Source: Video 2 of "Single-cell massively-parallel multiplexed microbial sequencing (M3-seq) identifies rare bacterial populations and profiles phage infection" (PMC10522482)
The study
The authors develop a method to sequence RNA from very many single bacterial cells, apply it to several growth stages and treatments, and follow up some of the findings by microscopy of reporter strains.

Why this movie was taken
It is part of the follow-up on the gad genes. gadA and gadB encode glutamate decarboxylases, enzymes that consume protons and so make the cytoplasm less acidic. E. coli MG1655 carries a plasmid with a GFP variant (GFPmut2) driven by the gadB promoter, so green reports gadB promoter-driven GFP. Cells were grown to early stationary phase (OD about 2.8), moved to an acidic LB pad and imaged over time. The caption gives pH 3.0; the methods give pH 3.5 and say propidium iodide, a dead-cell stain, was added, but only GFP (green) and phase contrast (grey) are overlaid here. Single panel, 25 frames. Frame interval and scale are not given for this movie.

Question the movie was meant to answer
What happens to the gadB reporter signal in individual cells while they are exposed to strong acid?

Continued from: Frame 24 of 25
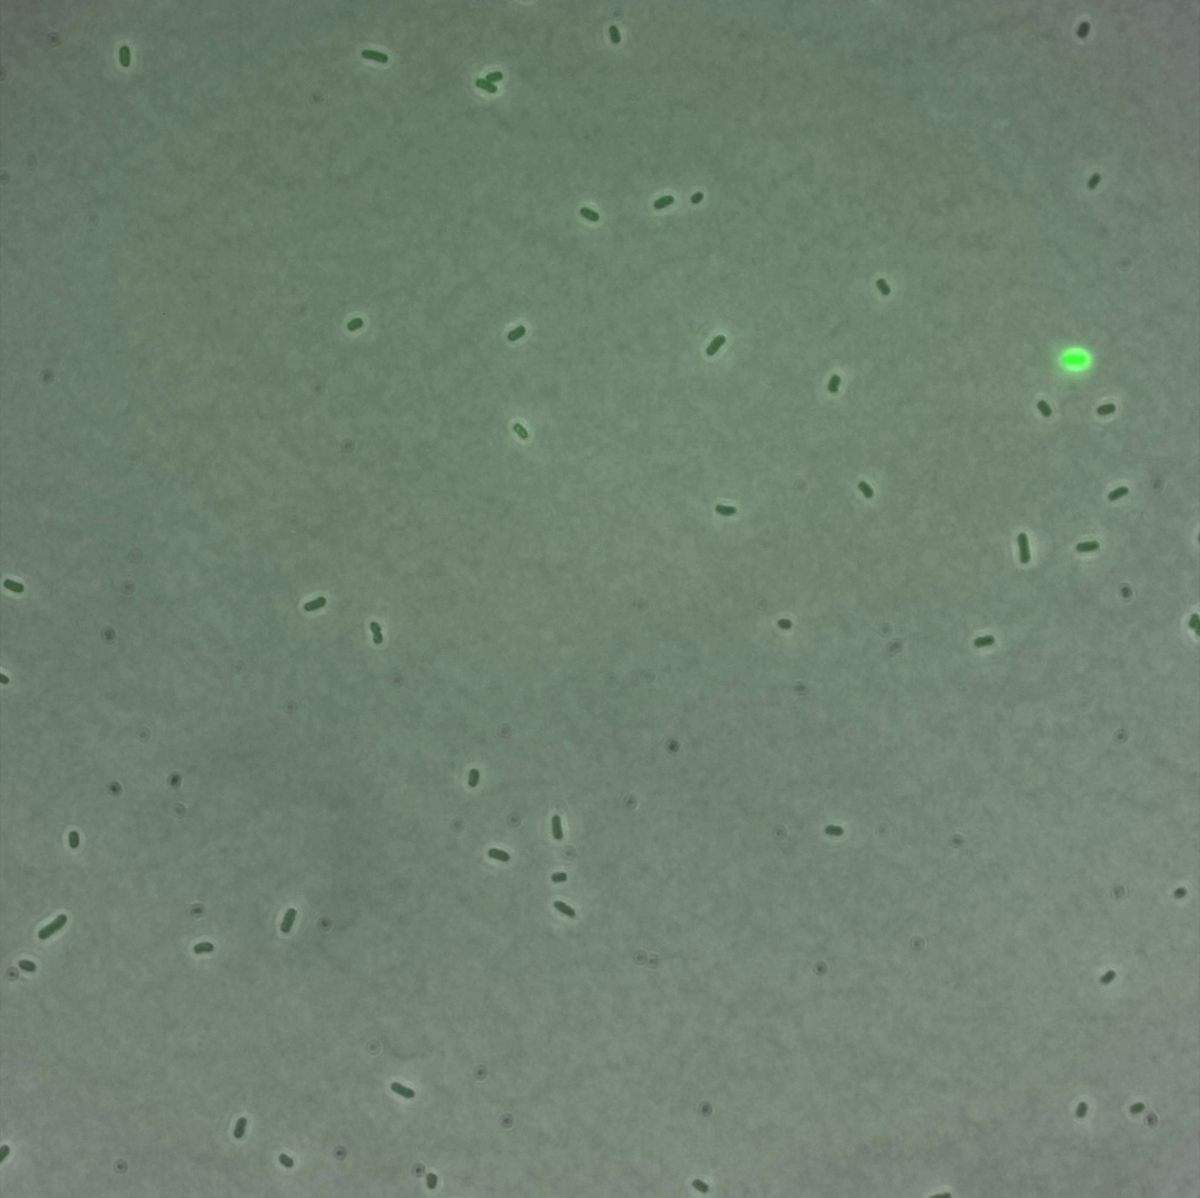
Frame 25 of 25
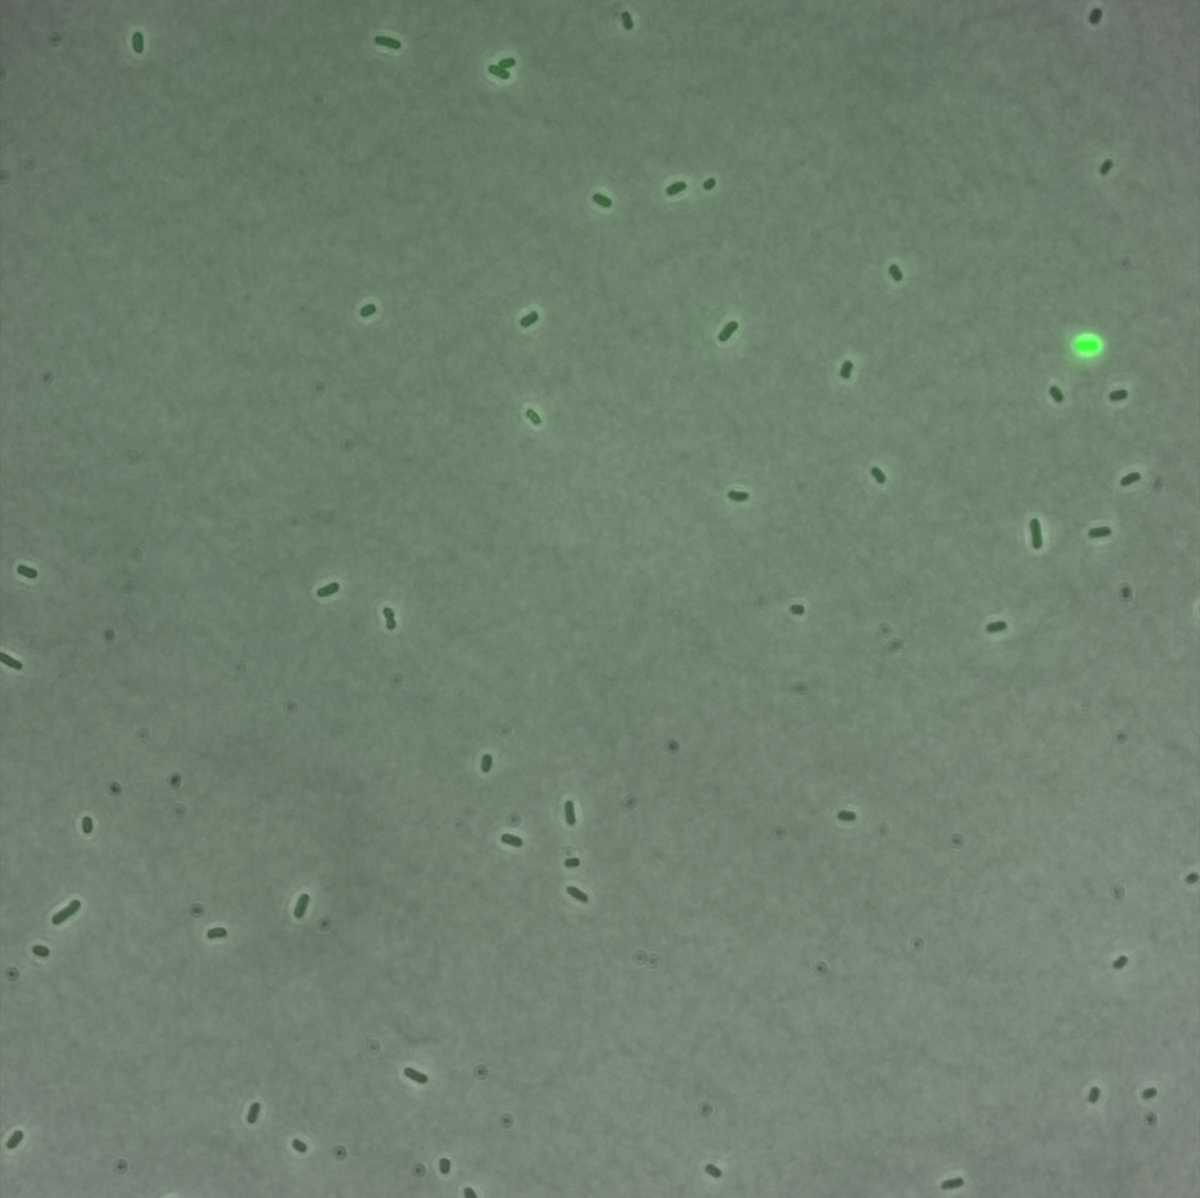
The population ends the movie unchanged over this last interval: the one strong gadB reporter cell keeps its GFP and length, the cells that lost theirs stay dark, and no new reporter-positive cell appears. The rods shift together by field drift and show no growth, division or new collapse.

Over the whole movie, acid exposure brings no visible reporter induction. Instead, nearly every rod failed once, abruptly and at its own time: GFP, where there was any, disappeared as the interior turned pale, and the rod then shortened by about a tenth and became grainy. That pattern fits envelope failure with acidification, and GFPmut2 quenched, unfolded or leaked, better than it fits promoter shutdown. Reporter-poor rods failed by frame 12, and the intermediate cell and one strong cell later, but another strong cell went dark by frame 11. The survivor may still be managing its protons through glutamate decarboxylation, but its saturated signal cannot prove this. Collapse strongly suggests death without proving it: that would need the propidium iodide signal or regrowth at neutral pH.

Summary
E. coli resists strong acid partly through GadA and GadB, which consume cytoplasmic protons while decarboxylating glutamate. The gadB reporter records past promoter activity as stored GFPmut2, whose brightness also falls with internal pH. Times are frame numbers, because no interval is given.

At frame 1 the stationary-phase population was already split: three strongly fluorescent cells, one or two intermediate, several faint and most near background. From frame 4 the rods failed one by one. Each typically turned pale inside, then shortened by about 12% and became grainy. Of 43 rods scored for shortening, 4 had changed by frame 6, 29 by frame 9 and 41 by frame 12. Faint cells lost GFP as they changed, the first by frame 6. One strong cell went dark by frame 11, the strong cell touching a dark neighbour by frame 14, and the intermediate cell at frame 16. Only the brightest cell kept its GFP and length to frame 25. No cell visibly switched on, recovered, grew or divided.

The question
In strong acid, all but one of the clearly fluorescent cells lose the gadB reporter signal, at different times and often abruptly, and no dark cell gains it. Frames 1 and 4 show the starting cells, frames 9, 12 and 16 the losses, and frame 25 the single survivor. Loss coincides with paling and shortening, so it probably reports envelope failure and acidification, not promoter shutdown. Reporter-poor rods failed by frame 12, and the intermediate and one strong cell later, which fits protection by high gadB expression. With so few bright cells, one early failure among them and a saturated survivor, it does not prove it. Death is unproven without propidium iodide, although in the companion recovery movie the microcolonies that can be traced start from reporter-bright cells.

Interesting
First, GFP loss, a pale interior and shortening follow one another within a few frames, without bursting. Turgor is probably lost as the envelope fails, and acid then coagulates proteins, half of which typically leave solution by about pH 5.1 in extracts (PMC13339084). I am confident in the sequence, less in the cause. Ratiometric pHluorin, an acid-stable red protein and propidium iodide would order acidification and leakage.

Second, reporter level seems to matter only when high: among rods with faint or no signal it did not predict when they shortened, while brighter cells mostly lasted longer. Perhaps a threshold of Gad activity is needed. Confidence is low. Many unsaturated single-cell traces, with added glutamate and gadC or gadAB mutants, would test this; in bulk, gadAB loss cut survival at pH 3.5 to about 4% (PMC13707565).

Third, a strong cell and a dark one touched at the start, yet failed several frames apart. The split may be noisy or bistable regulation, or plasmid loss or copy-number variation. A chromosomal gadB reporter plus a constitutive second colour, followed through lineages, would distinguish them.

